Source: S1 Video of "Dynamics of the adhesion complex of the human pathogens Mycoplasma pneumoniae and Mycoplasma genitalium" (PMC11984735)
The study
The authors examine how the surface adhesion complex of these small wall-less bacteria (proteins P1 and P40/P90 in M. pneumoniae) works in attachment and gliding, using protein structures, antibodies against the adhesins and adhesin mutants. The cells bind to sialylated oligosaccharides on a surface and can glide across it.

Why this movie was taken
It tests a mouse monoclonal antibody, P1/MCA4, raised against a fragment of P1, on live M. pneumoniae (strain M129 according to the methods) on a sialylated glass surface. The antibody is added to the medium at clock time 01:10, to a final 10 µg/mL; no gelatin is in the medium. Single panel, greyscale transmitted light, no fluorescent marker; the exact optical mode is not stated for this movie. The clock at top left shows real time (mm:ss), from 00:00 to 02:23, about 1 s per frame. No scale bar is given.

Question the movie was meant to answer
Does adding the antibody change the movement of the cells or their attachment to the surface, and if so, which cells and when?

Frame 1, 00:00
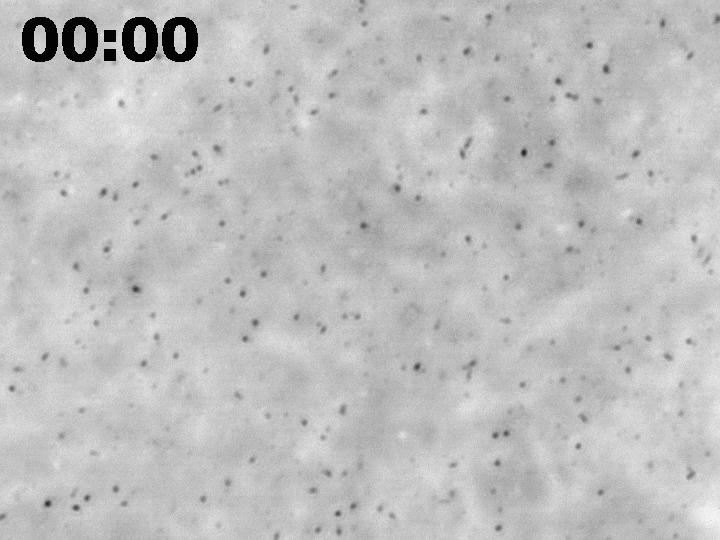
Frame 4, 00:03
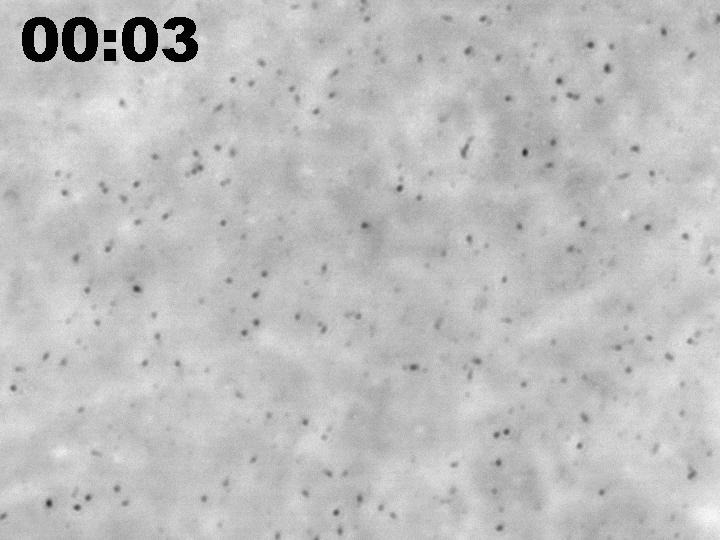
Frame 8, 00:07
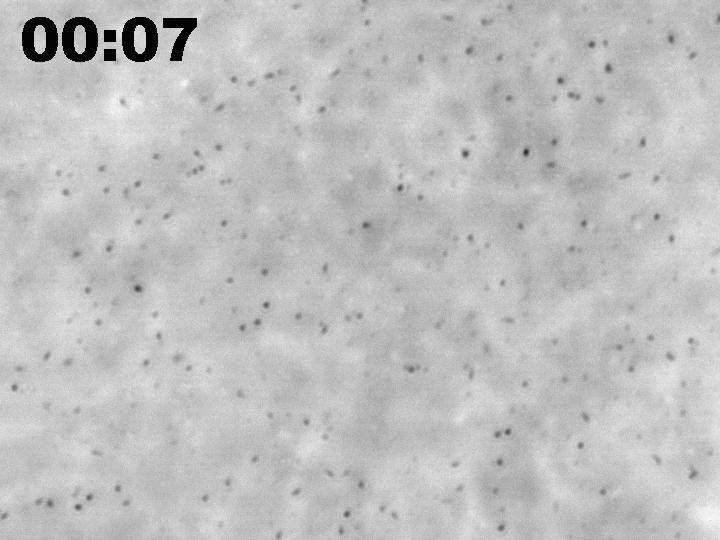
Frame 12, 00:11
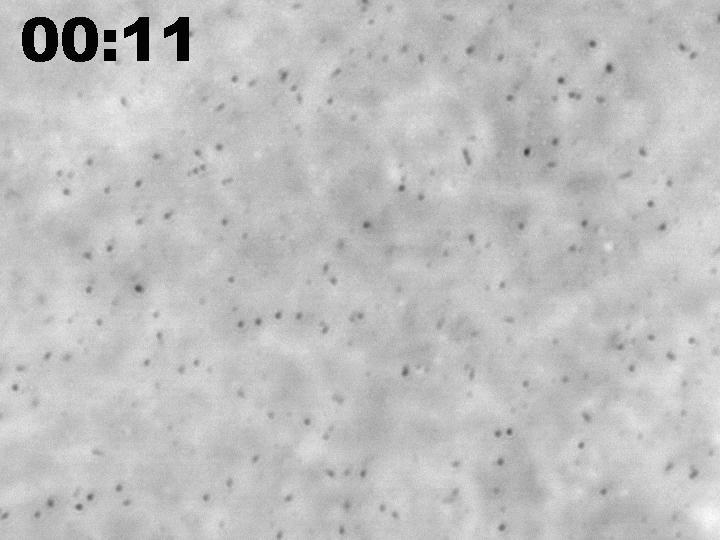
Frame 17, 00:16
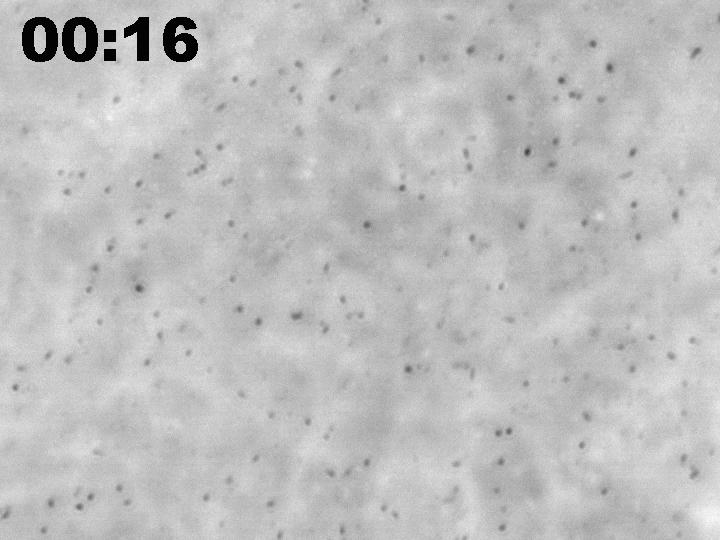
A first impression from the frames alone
The one surviving followed glider appears to be a cell that sat anchored for the first half minute. Seen by linking frames: a cell above the three-cell row holds position from 00:00 to about 00:34, leaves it by 00:36-00:40, loops past the elongated cell at about 00:50-00:53, curves back, and touches the elongated cell again at 01:09-01:10. The notes record parts of this path separately and list this glider as the probable exception to detachment. Inference: it switched from parked to gliding and may have re-entered the holding state when it slowed, so propensity to park could protect a glider. Contact with the elongated neighbour is the rival explanation, although other gliders touching neighbours were lost.

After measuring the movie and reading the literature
Lone glider surviving antibody had earlier sat parked
The one followed gliding bacterium of twelve that was still on the glass at the end of the movie had indeed sat still for the first 34 seconds, but other cells that had paused first were lost, so earlier parking is not shown to explain its survival.

No replicate, and no antibody-free movie without gelatin, is supplied; why one cell survived therefore cannot be settled here. Its history can.

Mycoplasma pneumoniae cells on sialylated glass rest or glide, and the P1/MCA4 antibody is reported to remove gliders and spare resting cells. The first reader proposed that the one surviving glider had itself been resting, and that readiness to park might protect it.

The track is right. The cell above the three-cell row is as still as stationary neighbours for 34 frames (SD about 0.36 px against a median 0.41). It leaves at f35-36, glides at about 3.8 px per frame, brushes the elongated cell at f52-55, loops back and merges with it at f71, as antibody is added. It does not leave: merged mass stays 2.6 times that of the elongated cell alone, against a 1.12-fold rise from refocusing, and from f119 two arms show. Of 12 gliders followed across f61-76 it alone is kept; 11 are gone by f123.

The protective reading is not supported. Of four followed gliders with an earlier pause, one was kept; of eight without, none (p=0.33). One cell sat for about 57 frames, woke at f58 and was lost at about f81; one of a pair had sat for about 40, and both are gone by f97; another paused about 20 and was lost at f109-110. A weak effect is not excluded by so few cells. Its halt needs no special cause: 11 of 12 gliders slowed between f66-70 and f74-78, so slowing did not save the others.

Contact with a stuck cell is the visible difference, and the pair's late swing would fit a cell held by its neighbour. That is inference. Of three gliders seen touching neighbours around the halt, two were lost, a resting cell nearby also turned, and centre distance to the nearest stationary cell does not single out the survivor. Chance is at least as good: the movie ends 22 frames after the last loss. Nor is every loss due to antibody: at least four gliders left before it, and the authors' control without gelatin loses about half its cells.

The paper reports the population rule, with MCA4 counts only in gelatin and a plus for gliding inhibition. The nearest other paper opened shows release of gliders but not resting cells by free sialyllactose. What is left as new is one cell's history, real but ordinary.

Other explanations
1) Parking history protects (the reader's view), about 5%. Of 4 followed gliders with a recorded earlier pause, 1 was kept; of 8 without, 0 (Fisher p=0.33); too few to exclude a weak effect, and pauses before tracking began cannot be seen. Lost pausers: #123, still about 57 s, woke f58, lost about f81; one of the #212 pair, still about 40 s, both members gone by f97, though which one is the parked cell is not resolved; #38, paused about f15-35, lost f109-110. A further one, #94, parked over 40 s and lost about f66, was lost before antibody, so says nothing of antibody. 2) Re-entry into a resting, resistant state on slowing: about 10%, not excluded, but 10 of the 11 lost gliders slowed too, so slowing alone does not protect. 3) Chance or censoring, about 50%. 4) Identity swap, or only the elongated cell left: under 3%; unbroken track, merged mass 2.6x, two arms. 5) Focus artefact: the refocus changes contrast by about 12% and does not make a second arm. 6) Losses not due to antibody: at least 4 gliders left before it, so the 11 losses cannot all be assigned to antibody; this also weakens the word 'survivor'.

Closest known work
PMC11984735 (opened): same movie, same population rule; no survivor or rest-to-glide switch in the passages read. PMC8498583 (opened) is the nearest other paper: free sialyllactose slows, stops or releases gliding M. pneumoniae but does not release non-gliding cells; same moving/resting asymmetry, different inhibitor, no single-cell pause history in the passages read. Seto et al. 2005, PMC1064011 (tried, not open; known only through citing papers): MCA3 slows and removes gliders with little effect on non-moving cells. PMC4923136, PMC7560827, PMC4959525 (opened): cite the antibody effect only. Rests between glides are established knowledge (Radestock and Bredt 1977, from memory, not opened). Left as new: the history of one cell.

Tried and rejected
Identity swap at f52-55 and f71: rejected by single-frame views and merged mass. Automatic 'survivors' #92, #105 and the end of #123: link swaps onto stationary cells (viewed for #123; inferred from start/end coincidence for #92 and #105); not counted. #117 as a waking cell: a passer-by crossed a cell that stayed put. #84, #26, #269: faint or barely displaced, not counted as gliders. Of 8 candidate losses before antibody, #75, #202 and #253 still show a cell after the track ends and #258 is too faint; only 4 were kept. Distance to the nearest stationary cell does not single out the survivor (17 px, against 12-34 px for the rest), but merged objects distort it. The reference-cell mass in a check was unreliable and replaced by 83 stationary cells.

